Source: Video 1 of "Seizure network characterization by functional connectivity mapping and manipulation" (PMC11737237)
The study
The authors combine widefield calcium imaging of mouse dorsal cortex with electrical microstimulation, drug-induced seizures and thermal ablation of a small cortical site, to study how activity travels in a bilateral network of primary somatosensory cortex (S1) and secondary motor cortex (M2).

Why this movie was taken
It is the pre-ablation recording, to be compared with one from the same experiment after ablation of right M2. An awake, head-fixed Thy1-GCaMP6f mouse (calcium sensor in Thy1+ neurons) is imaged through a cranial window over both hemispheres. Right S1 is stimulated for 1 s at 50 Hz (1-ms pulses, 0.5 mA). Single panel: colour shows dF/F, the fluorescence change from the 1 s before stimulation, from dark blue (just below 0) to yellow (0.12), corrected for blood signals and spatially smoothed. Videos average repeated trials within one mouse. There are 300 frames; the camera ran at 120 Hz with 470 and 530 nm light, but the movie's frame interval, stimulus onset frame, orientation and scale are not given.

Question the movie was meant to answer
Where, when and how strongly does calcium signal change across the cortex when S1 is stimulated with M2 intact?

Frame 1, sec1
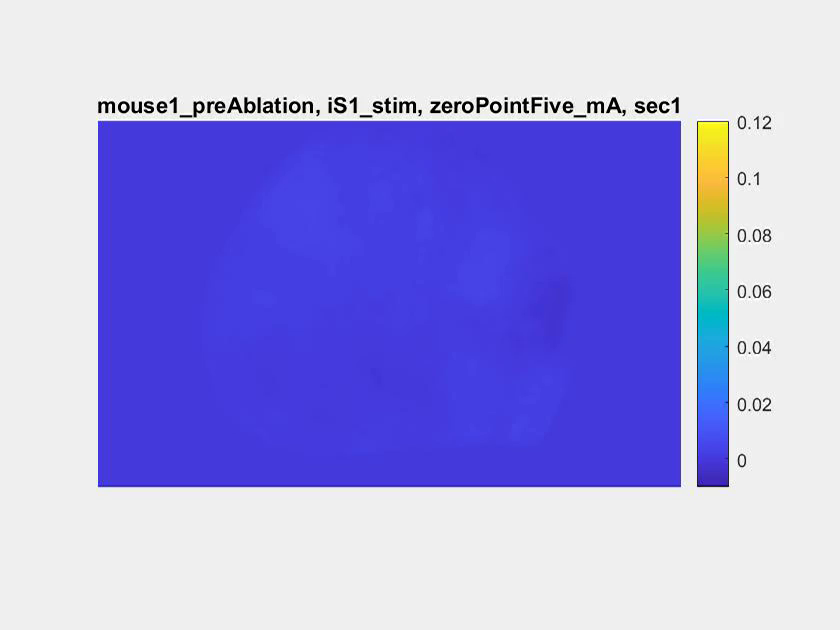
The dorsal cortex of this awake mouse is near its resting baseline, with no evoked response yet. The imaged cells are Thy1-GCaMP6f neurons, known from other work to be mainly excitatory pyramidal cells. When they spike, calcium enters through voltage-gated channels and GCaMP6f brightens, so each point pools calcium from many cell bodies, dendrites and axons rather than single spikes.

In mouse cortex generally, S1 and M2 excite each other through long-range axons, and callosal axons link each area to its partner in the other hemisphere, while local inhibitory neurons limit the spread. Fifty current pulses over 1 s in right S1 should drive nearby cells and axons directly, then test which connected areas are recruited through synapses. M2 is intact here, providing the reference for judging what its removal changes.

At sec1, dF/F sits close to zero across both hemispheres. A few broad patches lie barely above it, and a small area at one lateral edge dips slightly below. These are probably leftover spontaneous activity, which trial averaging reduces but does not erase, or imperfect blood correction. No focus stands out that could be assigned to stimulated S1, so this frame probably precedes stimulation. A flat map means little change from baseline, not silent neurons.

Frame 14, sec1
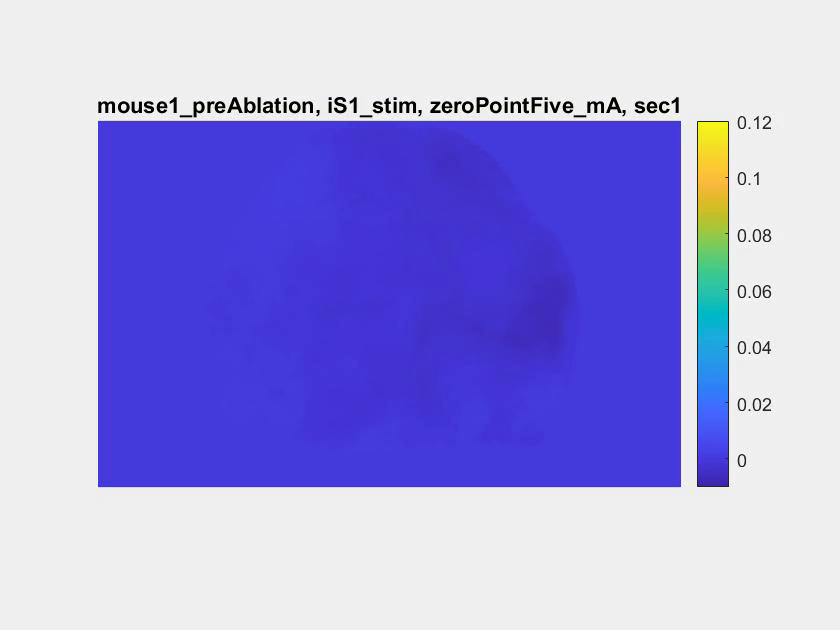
The cortex is still at rest: no local calcium rise marks stimulated S1, and neither M2 nor the opposite hemisphere shows a response. What changes is a slight sag in the baseline. The faint positive patches fade, and much of one hemisphere and the midline region slips just below zero, by less than 0.01 dF/F. The dip at the lateral edge persists and broadens, while the wider decrease waxes and wanes.

Fewer spikes would lower GCaMP6f fluorescence as calcium is pumped out and buffered, so a small lull in spontaneous firing could contribute. Residual blood signal is at least as likely, especially near the window margin, where correction may be poorer. This probably isn't stimulus-driven inhibition, because no excitation precedes it. These frames come before the second used as baseline, so nothing forces their average to zero and slow drift can show up here as a plain offset. They give a sense of the background variation an evoked response must exceed.

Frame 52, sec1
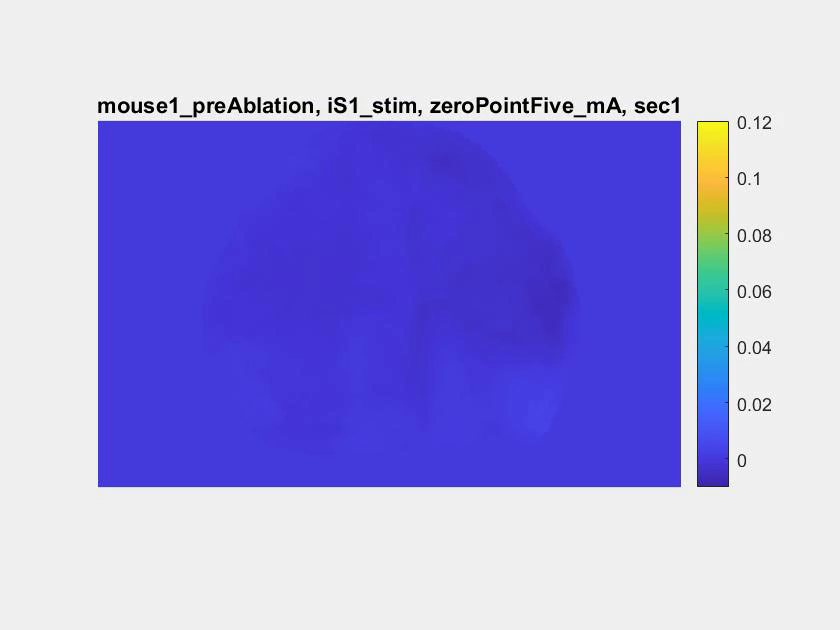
The cortex is still at rest, and its weak background fluctuations are shifting location. The lateral dip deepens briefly and then eases, while a shallow decrease comes to involve both hemispheres. In the same hemisphere as the dip, a small patch near one end of the window, probably posterior, rises to well under 0.01 dF/F, then shrinks but persists. Its neurons may be slightly more active on average, as happens when spontaneous activity drifts between cortical areas. It is too weak and too brief to mark stimulated S1, because 50 Hz drive should build calcium far faster than GCaMP6f signal decays.

A narrow below-zero strip now follows the midline, where the superior sagittal sinus and large veins lie. That fits residual blood signal better than a local drop in firing, and makes a vascular contribution to the other dips more plausible. No S1–M2 pattern or matched response across the hemispheres has appeared.

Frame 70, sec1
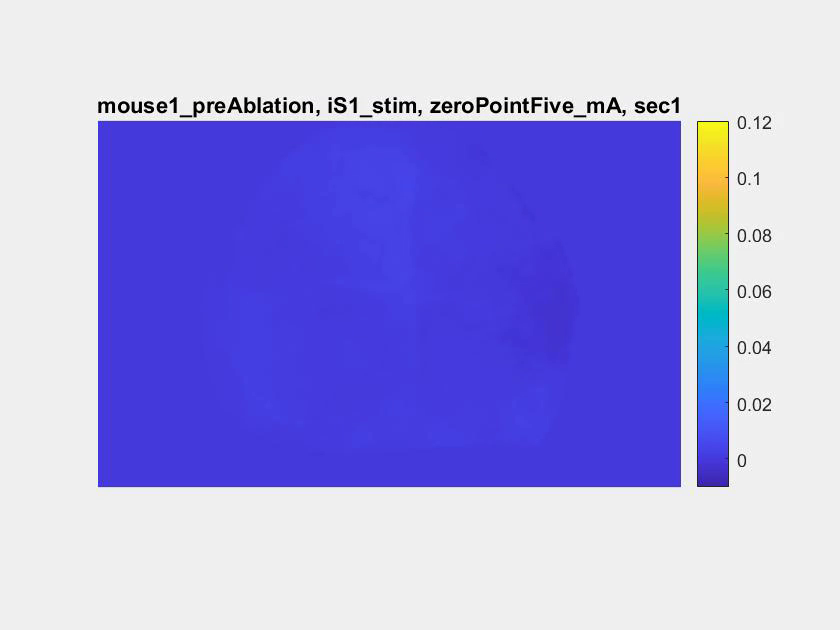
The cortex is still unstimulated as far as the signal shows, but its background is recovering: the shallow decrease across both hemispheres lifts toward zero and the midline strip fades. The lateral dip shrinks yet persists in the same place, which suits a slow blood-related residue at the window margin, though a local lull in firing remains possible.

Late in the interval, a faint rise of well under 0.01 dF/F builds beside the midline, mostly in the hemisphere opposite the dip, toward what is probably the frontal end. That territory may include M2, whose neurons could be slightly more active on average; spontaneous medial frontal activity is common in awake mice. It probably isn't relayed from stimulated S1, since no stronger lateral focus comes first. Its size matches the earlier fluctuations, and these frames still precede the baseline second, so the return toward zero is a real slow drift in firing or blood signal and not something the baseline calculation imposes.

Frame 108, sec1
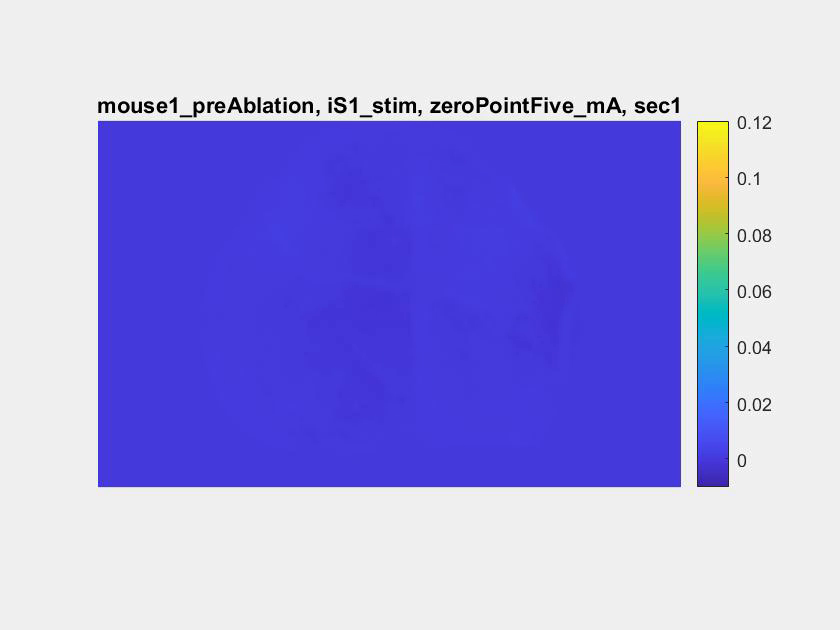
The cortex passes through one broad, weak rise and fall in signal, still without a response marking stimulated S1. The faint frontal rise spreads over most of both hemispheres, sparing a posterior-medial patch opposite the lateral dip, and then recedes. By the end, medial cortex in that hemisphere is slightly below zero. The swing stays under about 0.01 dF/F, so the earlier frontal rise was probably part of a widespread fluctuation, not M2 activity in particular.

In awake mice, arousal and small movements shift firing across the whole cortex, and some of that could survive averaging. Residual blood signal could also contribute: as the rise fades, a cross-shaped band lingers along the midline and across it, probably following large vessels or skull sutures. The lateral dip almost disappears at the peak and then returns, so it is less steady than a fixed margin residue would be. Small lateral patches appear briefly in each hemisphere, too weak and fleeting to indicate S1 drive.

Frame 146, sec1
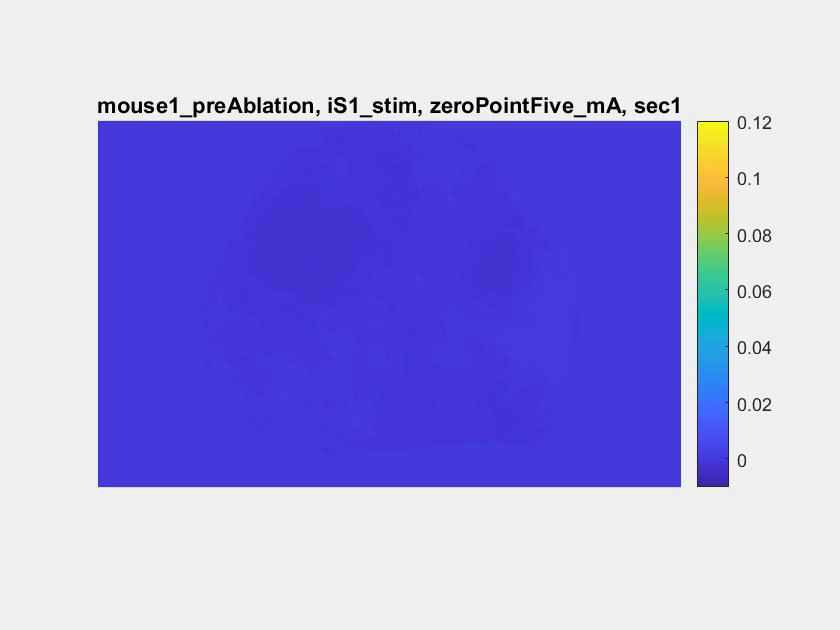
The cortex is still at rest, and its weak decreases now move from place to place. The lateral dip first broadens, then fades to near zero. A faint dip appears toward the probable posterior end of the opposite hemisphere, and a larger one follows posteriorly in the lateral dip's own hemisphere. Finally both hemispheres dip together at roughly matching sites in the front half, probably over sensorimotor cortex, while the posterior dip weakens. All stay within about 0.01 dF/F.

The loss of the lateral dip weakens my earlier idea of a fixed residue at the window margin. Paired dips suit a brief shared lull in firing: in mouse cortex generally, callosal axons and common thalamic or arousal input keep matching areas in step. Blood volume also fluctuates bilaterally, so imperfect correction could look similar. Stimulated S1 should instead begin as a strong one-sided rise, which has not appeared.

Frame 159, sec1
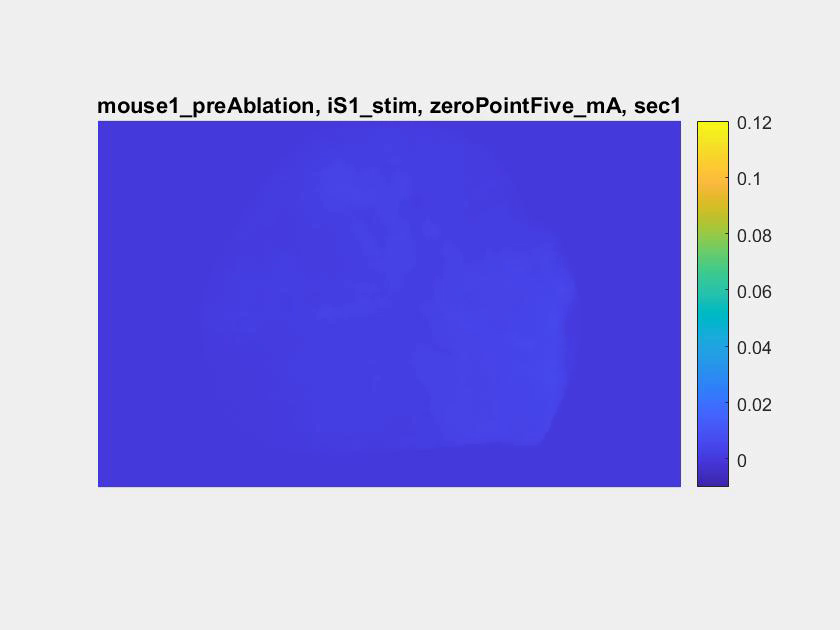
The cortex comes out of its shared lull and then turns weakly positive, mostly on one side, still without a clear response from stimulated S1. The paired front-half dips shrink and fade, while the midline strip deepens and then disappears with them, so a blood-related contribution to that lull now looks more likely.

A faint rise then builds at the lateral edge of the hemisphere that last dipped posteriorly and, by the end, spreads over most of that hemisphere's posterior-lateral cortex, along with patches in medial, probably frontal, cortex of the other hemisphere. On top of this slow rise the whole field brightens and dims together every five frames or so. At about 60 frames per second that is 11-12 times a second, which suits a mouse heartbeat, so the brief easing of the rise is probably blood pulsation and not neurons stopping and restarting.

More neurons in the lateral cortex may be firing together, as in spontaneous waves in awake mice. A lateral rise plus a medial frontal one loosely resembles S1-M2 coupling, but the signal is below about 0.01 dF/F and has no sharp peak. Directly driven S1 should build a steep focus, so this is a candidate onset only if it keeps growing.

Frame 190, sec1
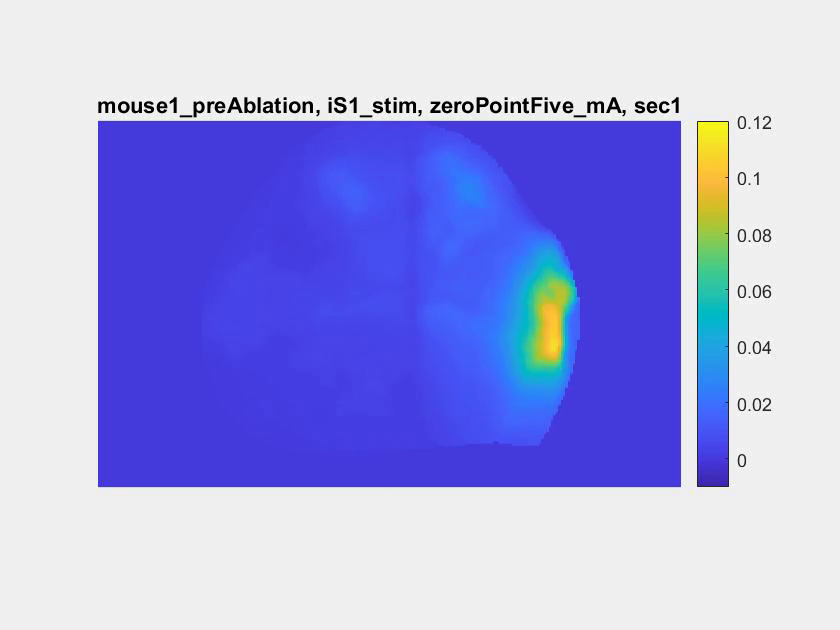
Right S1 is now being driven strongly, and M2 in both hemispheres is joining in. The earlier lateral rise was not the onset: it shrank to a faint edge patch first. That patch lies where the lateral dip had been, so the slow drift from dip to faint rise belongs to S1 tissue itself. Then, within about six frames (roughly 0.1 s at 60 frames per second), a steep focus reaches about 0.11 dF/F, about ten times the background fluctuations. Current pulses are probably firing local cells and axons directly, with recurrent excitation adding spikes and GCaMP6f summing the calcium. The focus meets the window margin, so active S1 may extend beyond view.

A separate frontal peak of about 0.025 in the same hemisphere, probably right M2, stands out from a weaker spread across that hemisphere, which favours long-range S1-M2 axons over simple local spread. In mice, superficial barrel-cortex neurons send dense axons to whisker motor cortex about 0.8 mm from the midline (PMC5938399). Its partner across the midline reaches about 0.015, while opposite S1 barely rises.

The order is partly visible: S1 leaves background first, right M2 separates from it a few frames later, left M2 one or two frames after that, and opposite S1 only begins at the end. This fits a relay from right M2 through callosal axons, but weak inputs also take longer to emerge from noise, and direct S1 projections or antidromic spikes could contribute.

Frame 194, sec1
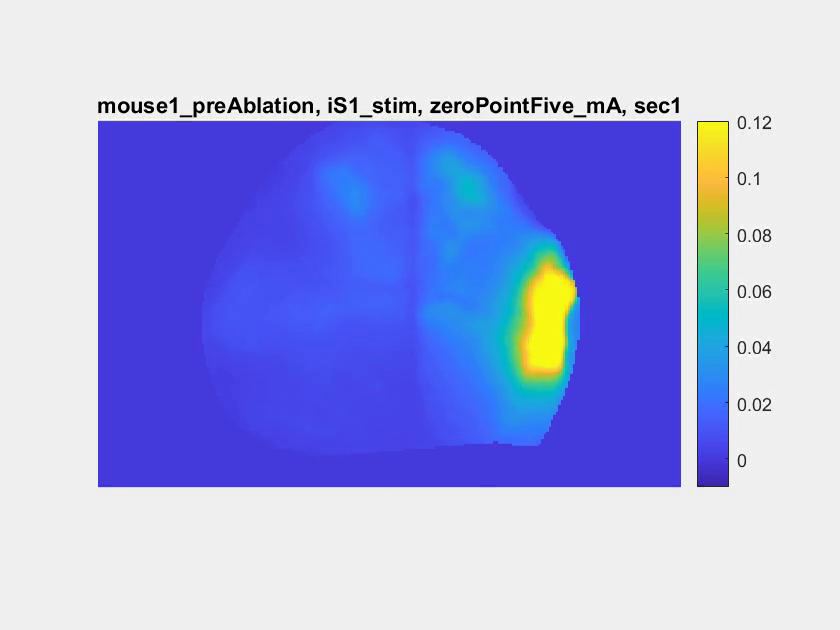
Right S1 is still being driven harder, and the connected network grows with it in place. Calcium in the S1 focus climbs past the top of the 0.12 scale, so its true peak can no longer be read. The widening saturated zone may include newly recruited neighbours, but a rising peak with smoothing and light scatter would also enlarge it. The steady frame-by-frame climb fits continuing pulses, with GCaMP6f summing calcium faster than it decays.

Probable right M2 rises to about 0.045 and left M2 to about 0.025, both at their original sites. This strengthens the case for a fixed long-range pathway over a wave creeping through cortex. Weaker medial sites behind right M2 also stand out, perhaps other motor or parietal-retrosplenial targets of S1. Opposite S1 now rises faintly, to roughly 0.01, no more than earlier background, so left M2 remains the clearest contralateral response. Parallel growth still doesn't reveal which route reaches it.

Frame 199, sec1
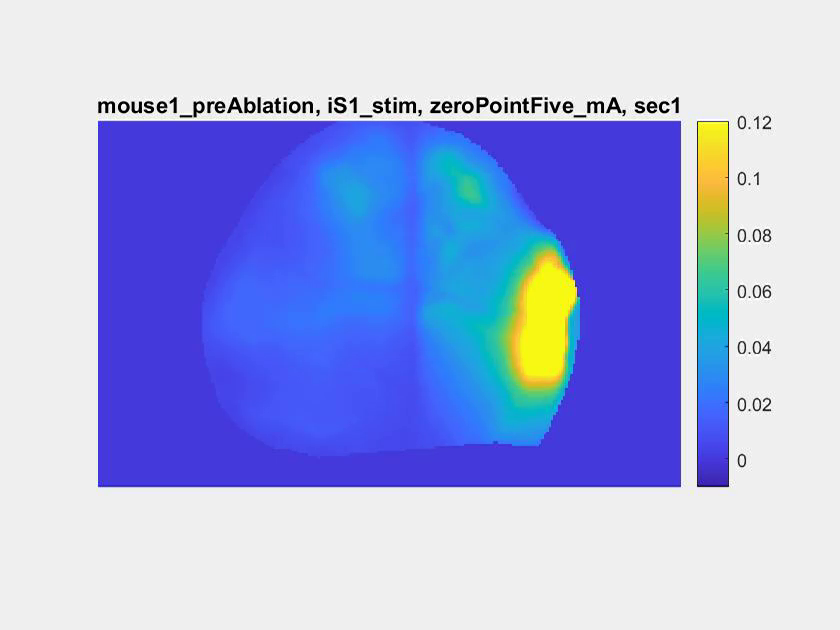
Right S1 is still being driven, and its recruited network now extends more clearly into the left hemisphere. Probable right M2 climbs to about 0.065 and left M2 to about 0.04, still at their original sites. Opposite S1 reaches roughly 0.015-0.02, now above the earlier background, so it has probably joined weakly. Callosal axons from right S1 could excite it, as could left M2 through its own S1 connections; these frames can't separate the two.

Left medial cortex behind M2 also rises, joined to opposite S1 by a faint band that roughly mirrors activity on the right. Posterior cortex lags, especially on the left, so the response still favours sensorimotor territory, although a general arousal or movement effect may add to the broad rise.

The saturated S1 zone grows in area by more than half over these few frames. Recruited neighbours may account for some of this, but a rising, clipped peak blurred by scattered light would widen in the same way. Continuing pulses and GCaMP6f's slow decay suit the buildup at every site; local inhibition may limit the spread, but isn't visible here.

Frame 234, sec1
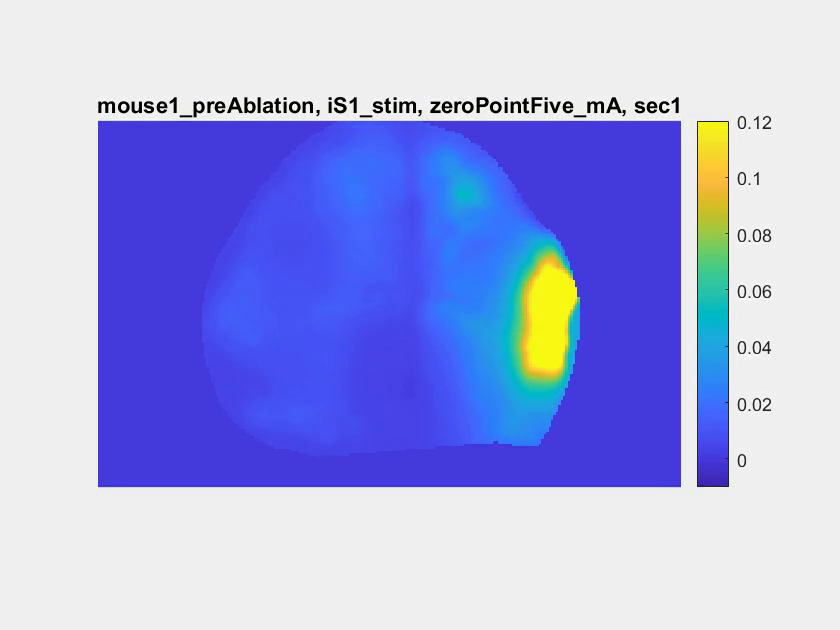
Right S1 and its recruited network peak, then begin to weaken while the pulses are probably still running. Right M2 first reaches about 0.07, left M2 about 0.05 and opposite S1 about 0.025, all near 0.35-0.45 s after the steep onset at roughly 60 frames per second. They then fall together to roughly 0.045-0.05, 0.02 and 0.01. S1 stays above 0.12 at its core, but its saturated zone loses about a third of its area, so signal around the driven focus is declining too.

A 1-s train that began at the steep onset would outlast this interval, so the decline is unlikely to be passive clearance after the last pulse. Synaptic depression, growing inhibition or failure of cells and axons to follow 50 Hz would each cut spiking, and calcium pumps and exchangers would then gain on entry. In mouse visual cortex, excitatory calcium responses to 50-Hz trains build less than those to 10 Hz, and at 100 Hz the active area shrinks while pulses continue (PMC11002944).

The M2 peaks fade in place, and neither hemisphere shows a self-sustaining wave. Left M2 loses more than half of its peak and right M2 about a third, perhaps reflecting weaker recruitment. However, posterior-medial left cortex also falls back near its baseline, so a shared arousal change or a blood-volume rise that absorbs light may exaggerate the decline.

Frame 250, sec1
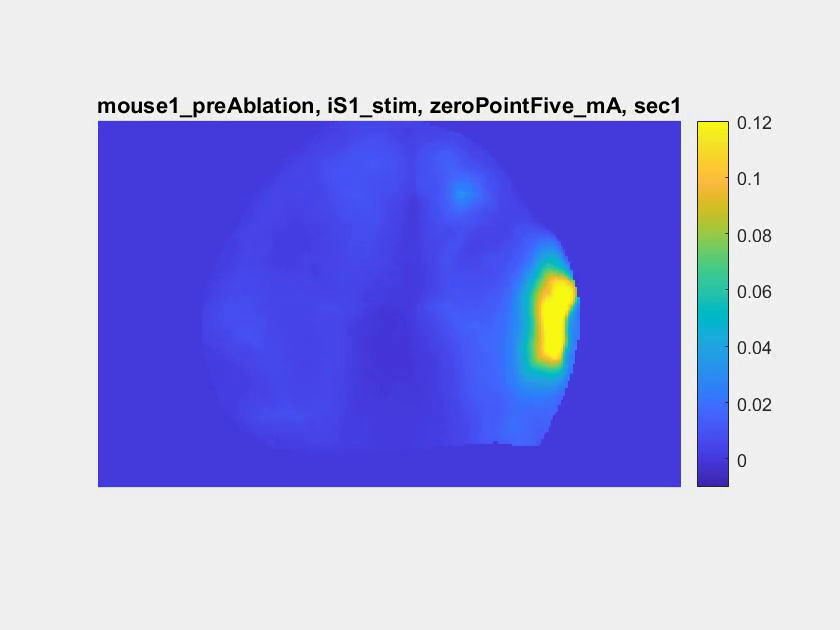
Right S1 and its network keep losing calcium signal, and the pace is uneven: the decline is gradual through most of this interval, then steepens in its last few frames. Over the interval, right M2 falls from about 0.045 to below 0.03, left M2 to roughly 0.01, and opposite S1 almost into the background. S1 stays above 0.12 at its core, but that zone has lost more than half of its area, fastest near the end.

Passive calcium clearance and GCaMP6f unbinding alone should fall fastest first and then slow, so the slow phase fits continuing drive that is losing its effect. A 1-s train starting at the steep onset would end about 60 frames later, in the second half of this interval and a few frames before the break. The late step is therefore probably the network losing its input, with fluorescence lagging the last spikes. A blood-related decrease could also add to it, since posterior-medial cortex on both sides of the midline falls back to about its baseline.

Right M2 still stands out from its surroundings, so the S1-linked response outlasts the weak general rise around it. No rebound or travelling wave appears.

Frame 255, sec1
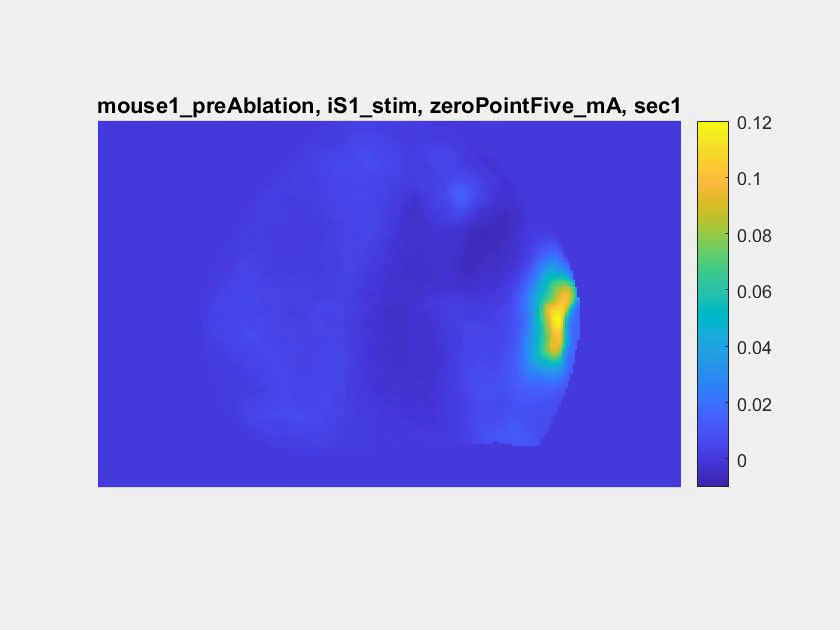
Right S1 and its network keep recovering, probably with little or no drive left. The S1 focus shrinks steadily until only a sliver of its core remains near 0.12, right M2 halves from about 0.03 to 0.015, and left M2 barely stands out from background. Pumps and exchangers clearing calcium, plus slow GCaMP6f unbinding, would give this fading in place. The larger calcium load in directly driven S1 probably keeps it visible longest.

A new decrease deepens between right S1 and right M2, probably over motor cortex, to about 0.005 below zero. Its neurons may be firing less than at baseline, through local inhibition or loss of excitatory input after strong drive. Incompletely corrected blood-volume increase is a serious alternative, since stimulated cortex usually draws blood within a second or so, and medial cortex also darkens. The lack of a matching left dip argues against a purely shared arousal change, but its size is within earlier background swings.

